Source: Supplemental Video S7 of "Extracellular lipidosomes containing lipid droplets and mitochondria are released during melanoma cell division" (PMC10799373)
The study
The authors use electron microscopy, confocal microscopy and live imaging of cultured FEMX-I cells, an aggressive melanoma line derived from a patient's lymph node metastasis, to study extracellular vesicles and the lipid droplets inside the cells. The paper calls the ends of the cell processes "cell extremities".

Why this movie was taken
It is one of a series following lipid droplets in living cells over several hours. FEMX-I cells, with no drug treatment or gene silencing stated, grow on a fibronectin-coated glass-bottom dish and were incubated with LipidSpot 610 for 2 h before filming. Single panel: phase contrast in grey shows the cells; red is LipidSpot 610, a neutral lipid dye that accumulates in lipid droplets. Widefield microscope, 20x objective, 37 °C, 5% CO2. The clock at top right is in minutes and runs from 0 to 315; 64 frames, so about 5 min apart. Scale bar 10 µm.

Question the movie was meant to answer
How do the shape and position of a living melanoma cell change over several hours, and what happens to its lipid droplets meanwhile?

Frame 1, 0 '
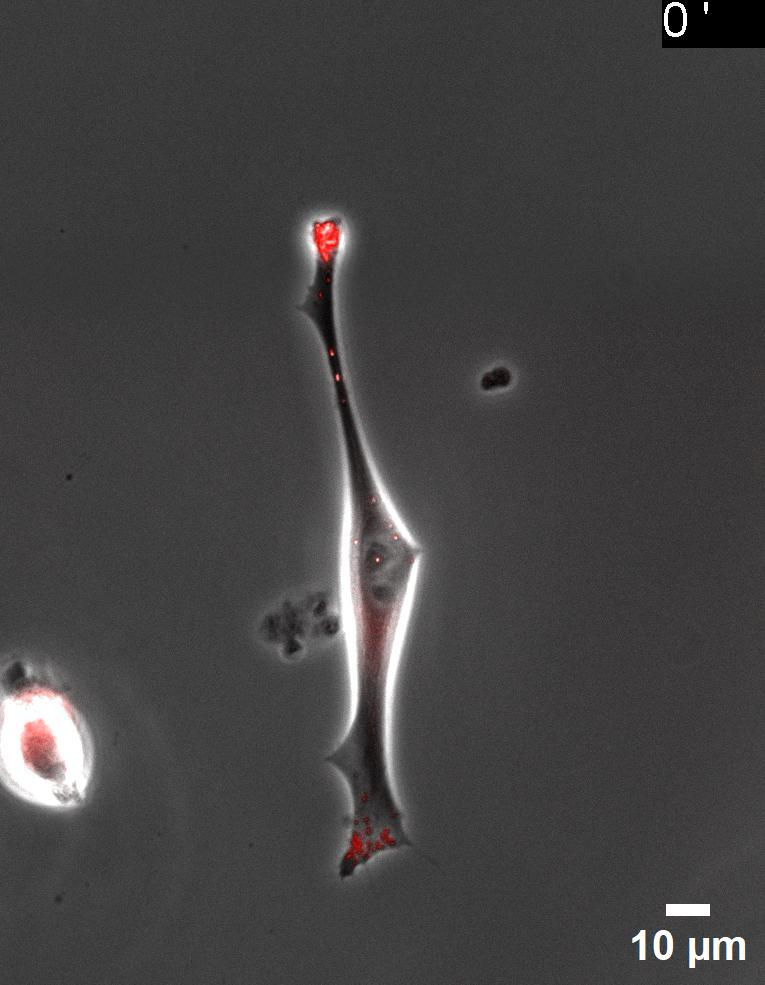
This FEMX-I melanoma cell is stretched between two opposite attachment sites and keeps most of its lipid droplets at its extremities, far from the nucleus. Droplets are neutral-lipid stores, mainly triglycerides and sterol esters, which bud from the endoplasmic reticulum inside a phospholipid monolayer. In other cells they travel along microtubules on kinesin and dynein and supply fatty acids for energy and membranes. Adhesion to fibronectin through integrins, with actin protrusion at one end and actomyosin contraction at the other, lets such a cell elongate, pull in a process and move. The movie asks whether droplets stay put, travel or redistribute as this happens.

At the start the cell is a spindle about 150 µm long, its nucleus, with dark nucleoli, in the thicker middle. LipidSpot packs one narrow, phase-bright, bulbous tip, while the other end is flatter and fan-shaped, with pointed corners and separate droplets. Only a few droplets lie in the shaft and around the nucleus; the diffuse signal beside it is probably dye in internal membranes. The concave edges between anchored corners suggest tension. The bulbous tip may be a weakly attached trailing end, but one frame cannot show direction. A neighbouring cell is rounded, perhaps dividing, loosely attached or dying.

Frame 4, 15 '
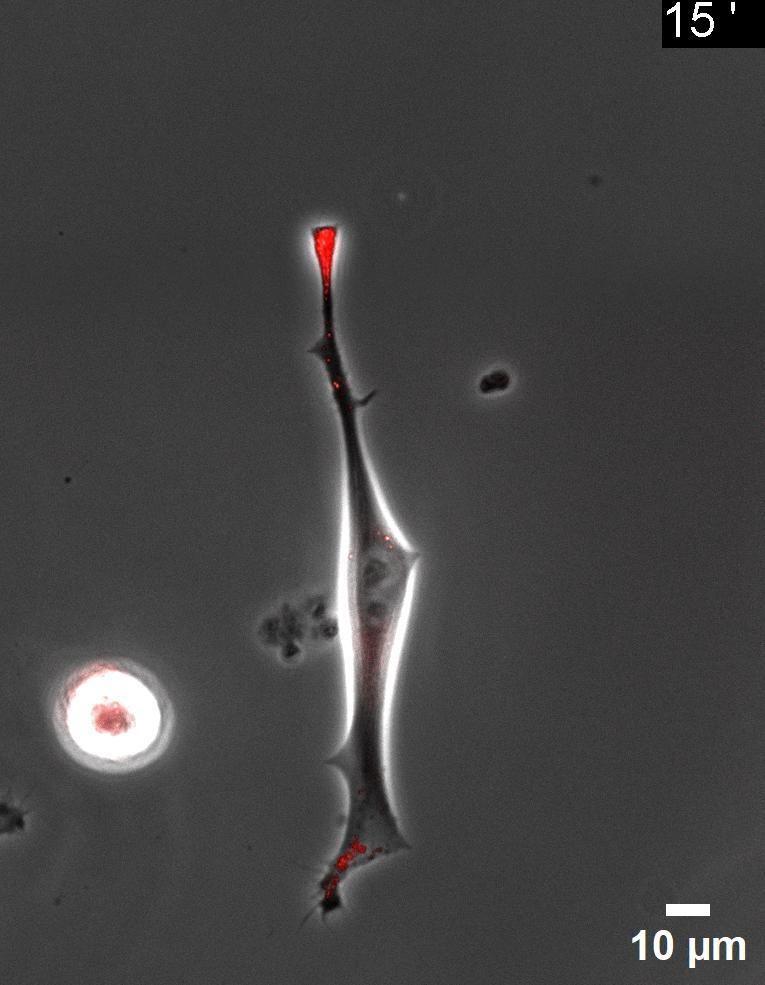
The cell is pushing out one corner of its fan-shaped end, and lipid droplets move into the new process while the nucleus hardly shifts. Over 15 min that corner advances roughly 8 µm and ends in a dark, flat tip with fine spikes, probably actin-rich filopodia testing the fibronectin. Droplets that were scattered across the fan now lie mostly in a file along this process, and few remain at the opposite corner. Motor transport or cytoplasm drawn in by the protrusion could both do this; 5 min sampling cannot separate them.

The opposite tip stays packed with droplets but changes from a bulb to a longer wedge, its cargo spreading toward the shaft. It has drawn back only about 2 µm, so the trailing-end idea remains unproven. A small side spike has sprouted from the shaft.

The neighbouring cell still had processes at 5 min, then became fully round and shifted, suggesting weak attachment; mitotic rounding remains possible.

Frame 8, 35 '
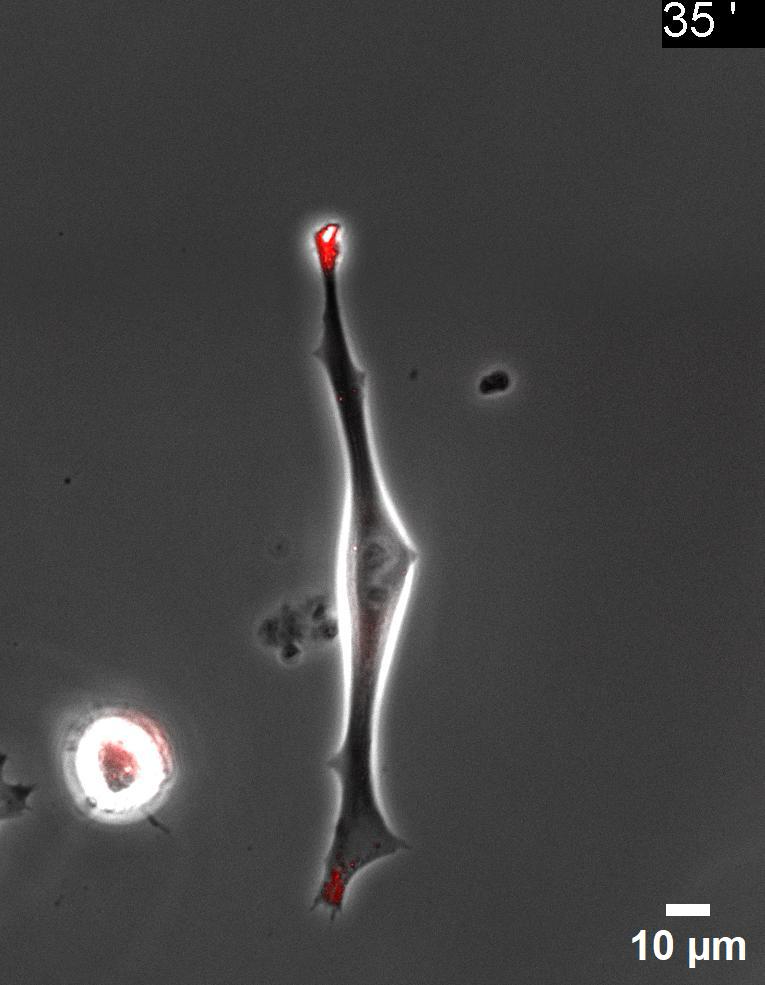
The cell now shifts mass toward its droplet-packed tip. Its nucleus slides about 4 µm that way, mostly by 30 min, while the side corner beside it stays anchored, so this is movement inside a held outline. The shaft behind that tip thickens and absorbs the small side spike, probably by cytoplasmic inflow and local spreading. This weakens the earlier idea that this tip is a trailing end, though it has hardly advanced.

Lipid droplets concentrate further at both extremities. At the packed tip, they clear from the neck by 35 min as the wedge shortens into a phase-bright bulb, suggesting a thicker, less spread end. In the opposite process, outgrowth stalls and the file of droplets becomes a compact cluster by 25 min. Most droplets near the nucleus are gone from view; transport outward is plausible, but leaving focus or consumption is possible.

The round neighbour shifts about 11 µm, its lipid-rich rim turns, and it extends brief processes: probably alive and loosely attached, with no division seen.

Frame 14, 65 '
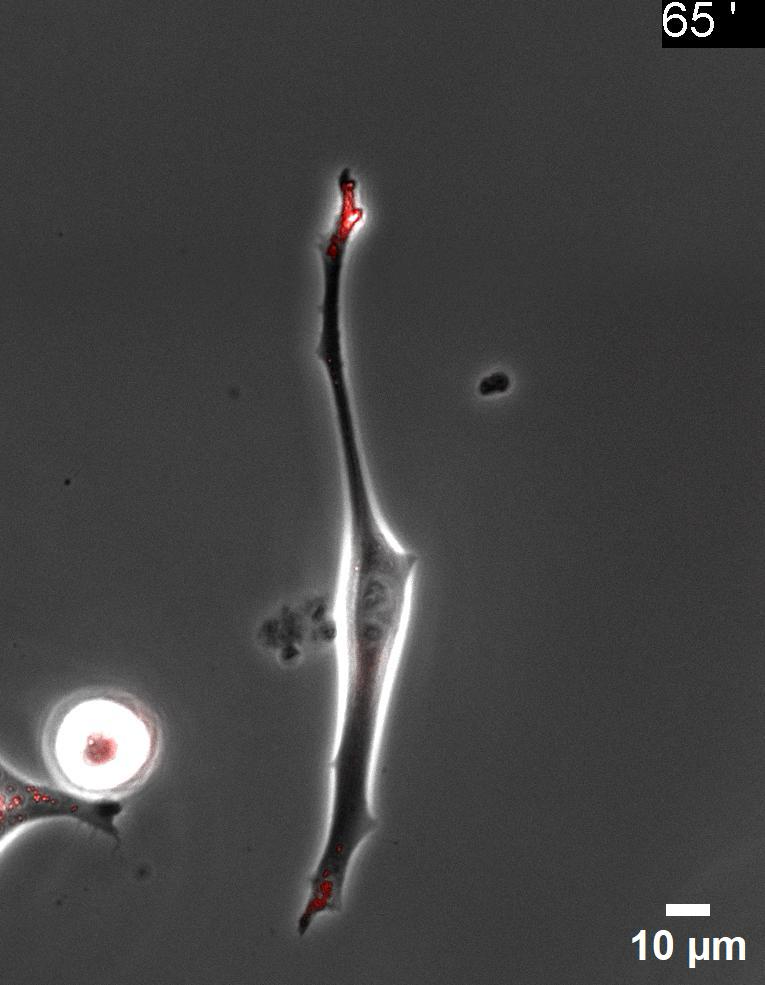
The cell is now pulling itself out from both ends at once, and the lipid droplets travel with the two extremities. The packed tip, no longer passive, begins extending at about 50 min and gains roughly 12 µm. It ends in a dark, flat point ahead of its droplets, probably actin-rich, while a few droplets lag at the neck. The opposite process also lengthens around 50 min, and its compact cluster loosens into a file just behind the new tip. The competing fan corner is drawn in, so this end becomes one process.

The nucleus reverses, sliding about 9 µm toward the former fan, mostly after 55 min, as the shaft on the packed side thins. The earlier mass shift was therefore not a commitment to a direction; opposed pulling, with contractility shifting the cell body, is plausible.

The round neighbour again extends and withdraws processes. A third cell's process reaches it, its droplets likewise behind a dark tip.

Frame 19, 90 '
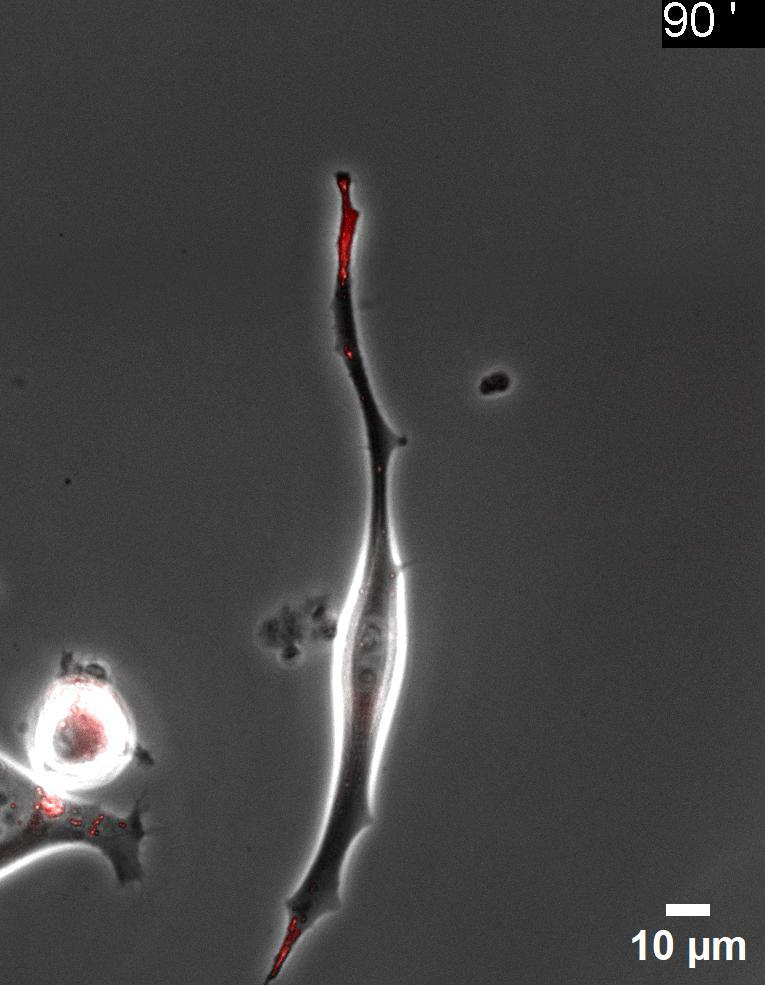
The cell now commits more strongly toward the former fan end, and there protrusion precedes the lipid droplets. That tip first pulls back slightly and branches, then by 80 min sends out a thin process with droplets still bunched at its base. They fill it by 90 min as it reaches the field edge, at least 14 µm further out. This weakens the idea that droplets drive outgrowth; motors or inflowing cytoplasm could carry them in.

The nucleus slides another 10 µm the same way, mostly by 80 min. The corner beside it collapses to a thread, probably a retraction fibre, suggesting lost adhesion frees the cell body. The opposite tip stalls but holds, its bright bulb thinning and its droplets drawn into a longer file, with a few left along the shaft. A new spiky side protrusion at 80 min shrinks to a knob, while the shaft stays bent toward it.

The round neighbour grows several ruffling processes, one with droplets gathering at its base, so it is alive and probably trying to respread. The third cell's tip broadens into a spiky fan.

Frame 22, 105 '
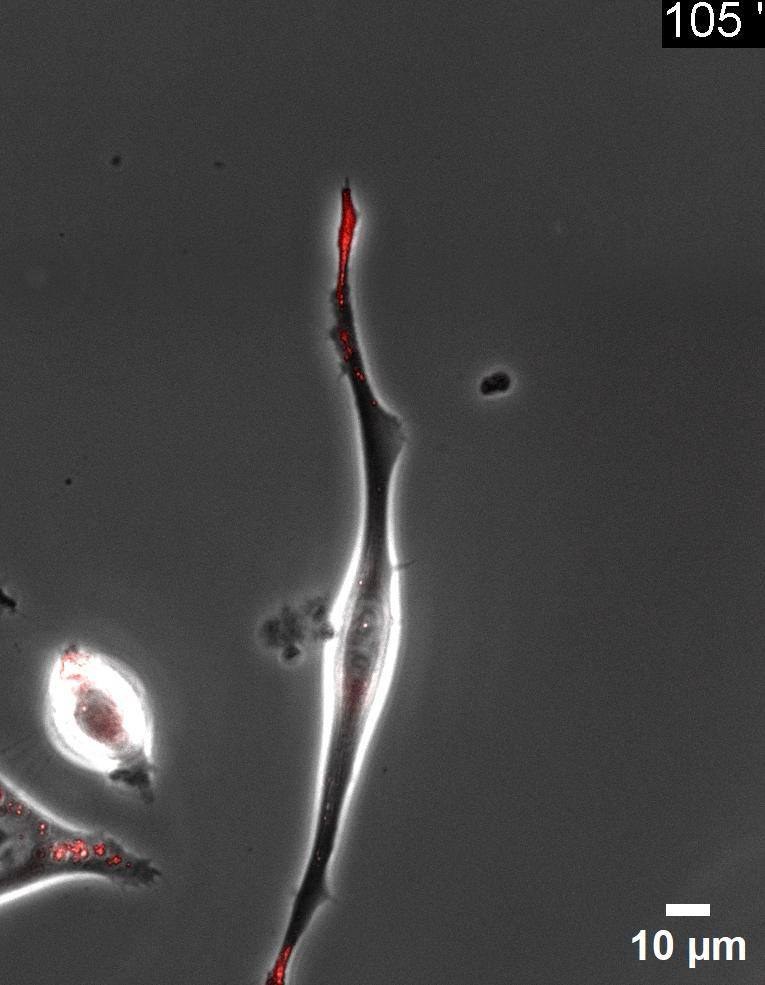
The cell's drive toward the former fan end now loses its pull on the nucleus, which stops and drifts about 3 µm back toward the packed tip. The leading process still narrows and loses a side corner, and its droplets' rear edge moves outward about 7 µm. Its tip is out of view, so its advance cannot be judged.

The packed tip draws back 2-3 µm, and by 105 min some droplets lie along the shaft behind it. Droplets therefore need not stay at an extremity; transport inward or cytoplasm squeezed back by retraction would both fit. The small side knob has broadened into a flat triangular lamella, probably a new adhesion site.

The round neighbour anchors at three points by 95-100 min, then becomes a bipolar spindle, separated from the third cell, with droplets collected toward one pole. This supports respreading. The third cell's fan collapses to a spiky point as droplets move up behind it, so droplets can advance without the tip itself extending much.

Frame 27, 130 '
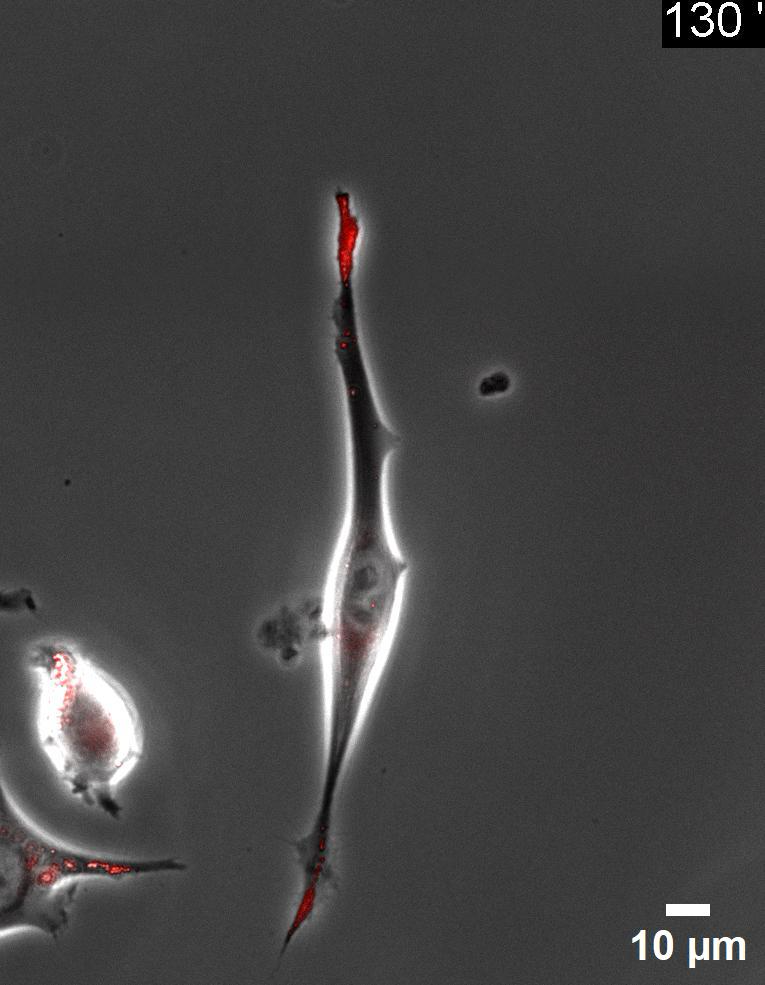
The cell reverses: it pulls in the process that was leading and moves its body back toward the droplet-packed tip. The leading process's tip comes back into view and retracts about 6-8 µm, mostly between 115 and 120 min. Its main droplet cluster moves inward with it, its rear edge about 14 µm closer to the nucleus, and a loose file of droplets trails further up the shaft. Cytoplasm squeezed inward or motor transport could do this. The thin point ahead may be a retraction fibre, and the spiky lamella behind the droplets at 130 min probably a new attempt at adhesion.

The nucleus slides about 10 µm the same way, while the shaft beyond it thickens and straightens. The cell body refills the corner that had collapsed to a thread, so that contact had held. The packed tip barely moves, but most droplets behind it are gone from the neck by 115 min, probably gathered into the tip. The earlier "commitment" was temporary.

The third cell's tip advances about 6 µm by 115 min without its droplets following, then narrows. The neighbour ruffles but remains poorly spread.

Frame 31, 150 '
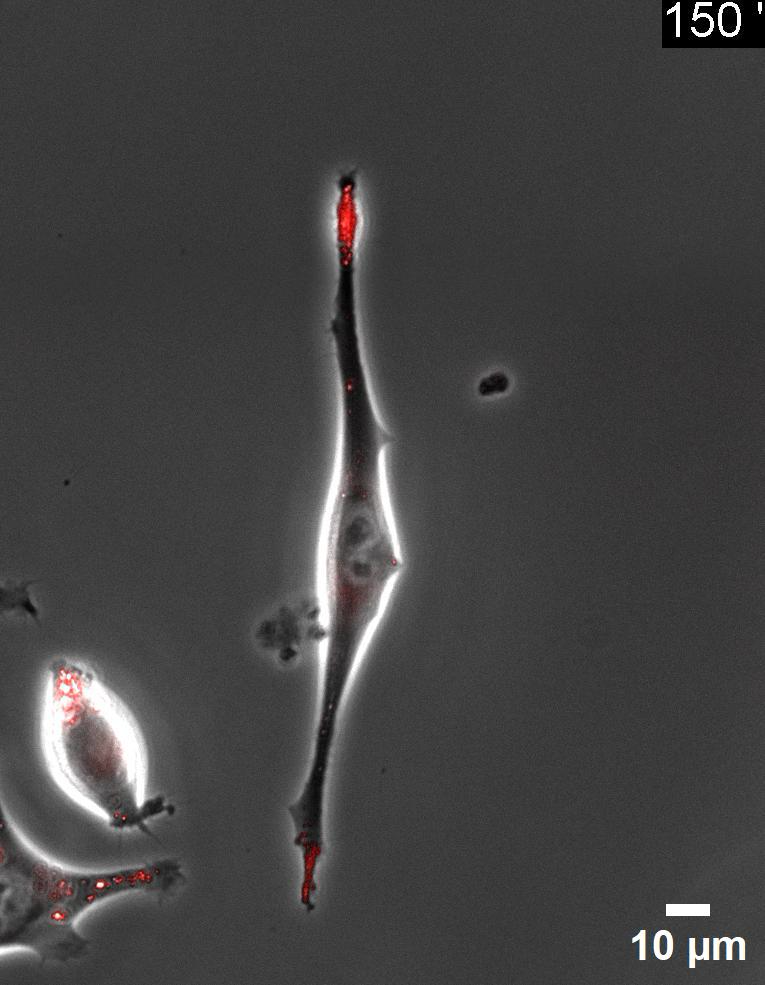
The cell now translocates toward the droplet-packed tip, but its parts move in turn. The nucleus slides steadily, about 10 µm, mostly by 145 min; the former leading tip releases late, its thin point drawing in about 12 µm, half of that between 140 and 145 min; the packed tip advances about 4 µm, mostly in the last 5 min. Nuclear movement before either tip shifts much suggests contractility inside the shaft, not simple towing by a new protrusion. The packed tip now looks more like a front than the trailing end first suggested.

Droplets keep to their own extremities: the retracting cluster shifts inward with its tip as the loose file behind it closes up, and the packed cluster rides outward behind a dark, probably actin-rich cap. The retracting shaft thickens, probably with returning cytoplasm. The corner beside the nucleus holds, and a lone droplet sits there from 140 min.

The third cell's tip broadens into a fan by 145 min without advancing, and its droplets then spread about 6 µm toward it, so shape change again comes first. The neighbour stays poorly spread, its droplets mostly at one pole.

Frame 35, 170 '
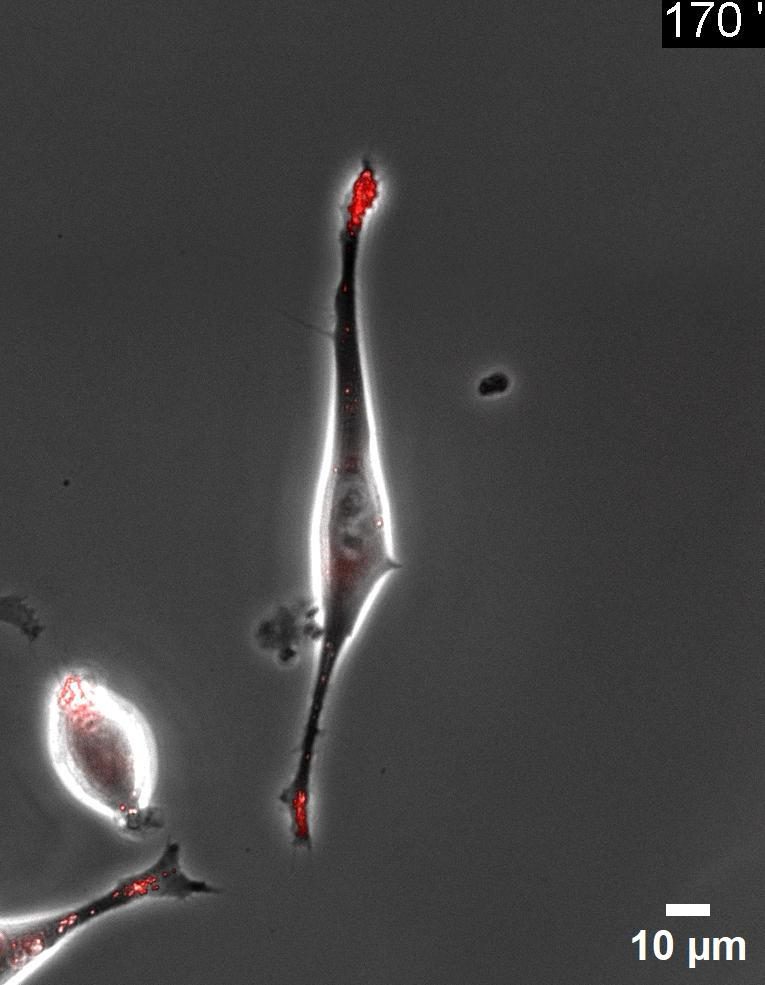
The cell now completes a step toward the droplet-packed tip by releasing its rear. The retracting tip draws in about 14 µm, mostly between 155 and 165 min, back to its side lamella, which shifts only a few micrometres and so probably acts as the next anchor. Behind the nucleus the shaft thins, so earlier thickening there was temporary; cytoplasm has probably moved forward. After 155 min the nucleus slides about 6 µm the same way, past the still-attached side corner, and a droplet from that corner appears to travel with it.

The packed tip forks at 155 min, then bends, gaining only 2-3 µm. Rear release thus outpaces front advance, shortening the cell, as contractile pulling would predict. Both droplet clusters compact at their own extremities, the packed one's rear edge moving about 6 µm outward.

The third cell extends a two-pronged tip ahead of its droplets. The neighbour's ruffle at its droplet-rich pole, largest at 165 min, is withdrawn by 170 min.

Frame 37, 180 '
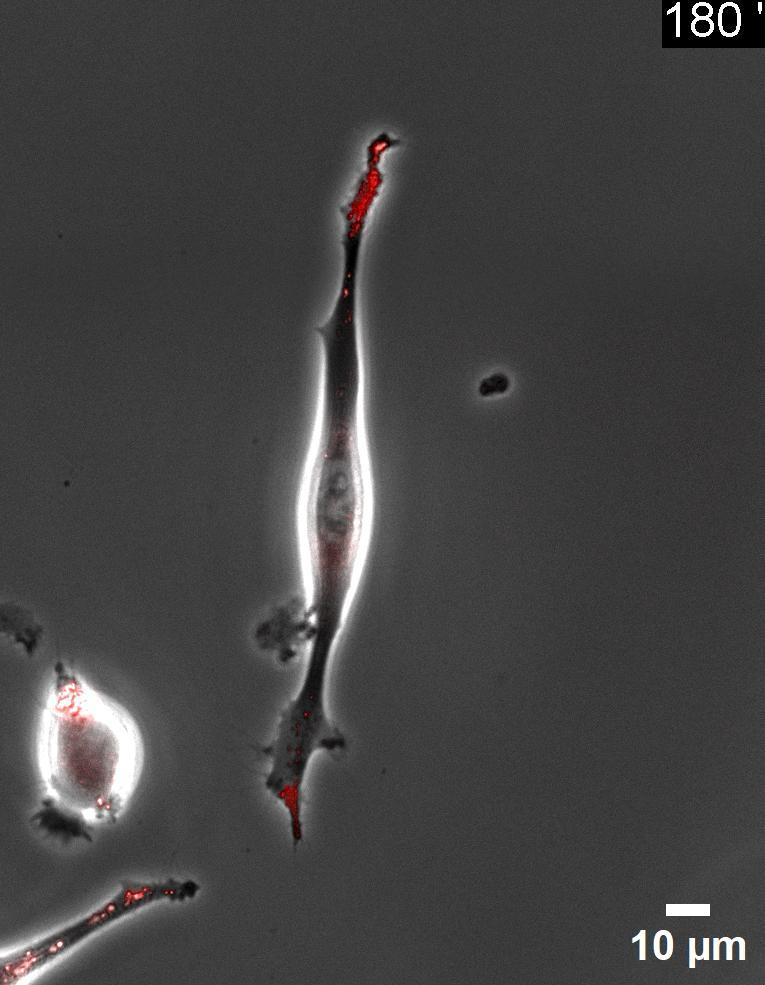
The cell is now lengthening at its front while its rear re-spreads instead of letting go. At the packed tip, a thin, dark, probably actin-rich process appears by 175 min without droplets. By 180 min it has gained about 6 µm and hooked over, and droplets have entered it, so protrusion again leads cargo.

The corner beside the nucleus finally detaches by 175 min, briefly leaving a thin fibre. The cell body straightens into a narrower, more symmetrical spindle, and the nucleus slides about 3-4 µm toward the packed tip, mostly after release, consistent with lost restraint.

The rear tip barely moves, but the shaft just nucleus-ward of its droplets grows flat lamellae on both sides, probably by local actin assembly and new adhesion. Small droplets scatter through this spread region while the main cluster stays at the extremity.

The third cell's two-pronged tip collapses to a knob, drawing back about 5 µm, and a few droplets now lie close behind it. The neighbour ruffles at both poles but remains rounded.

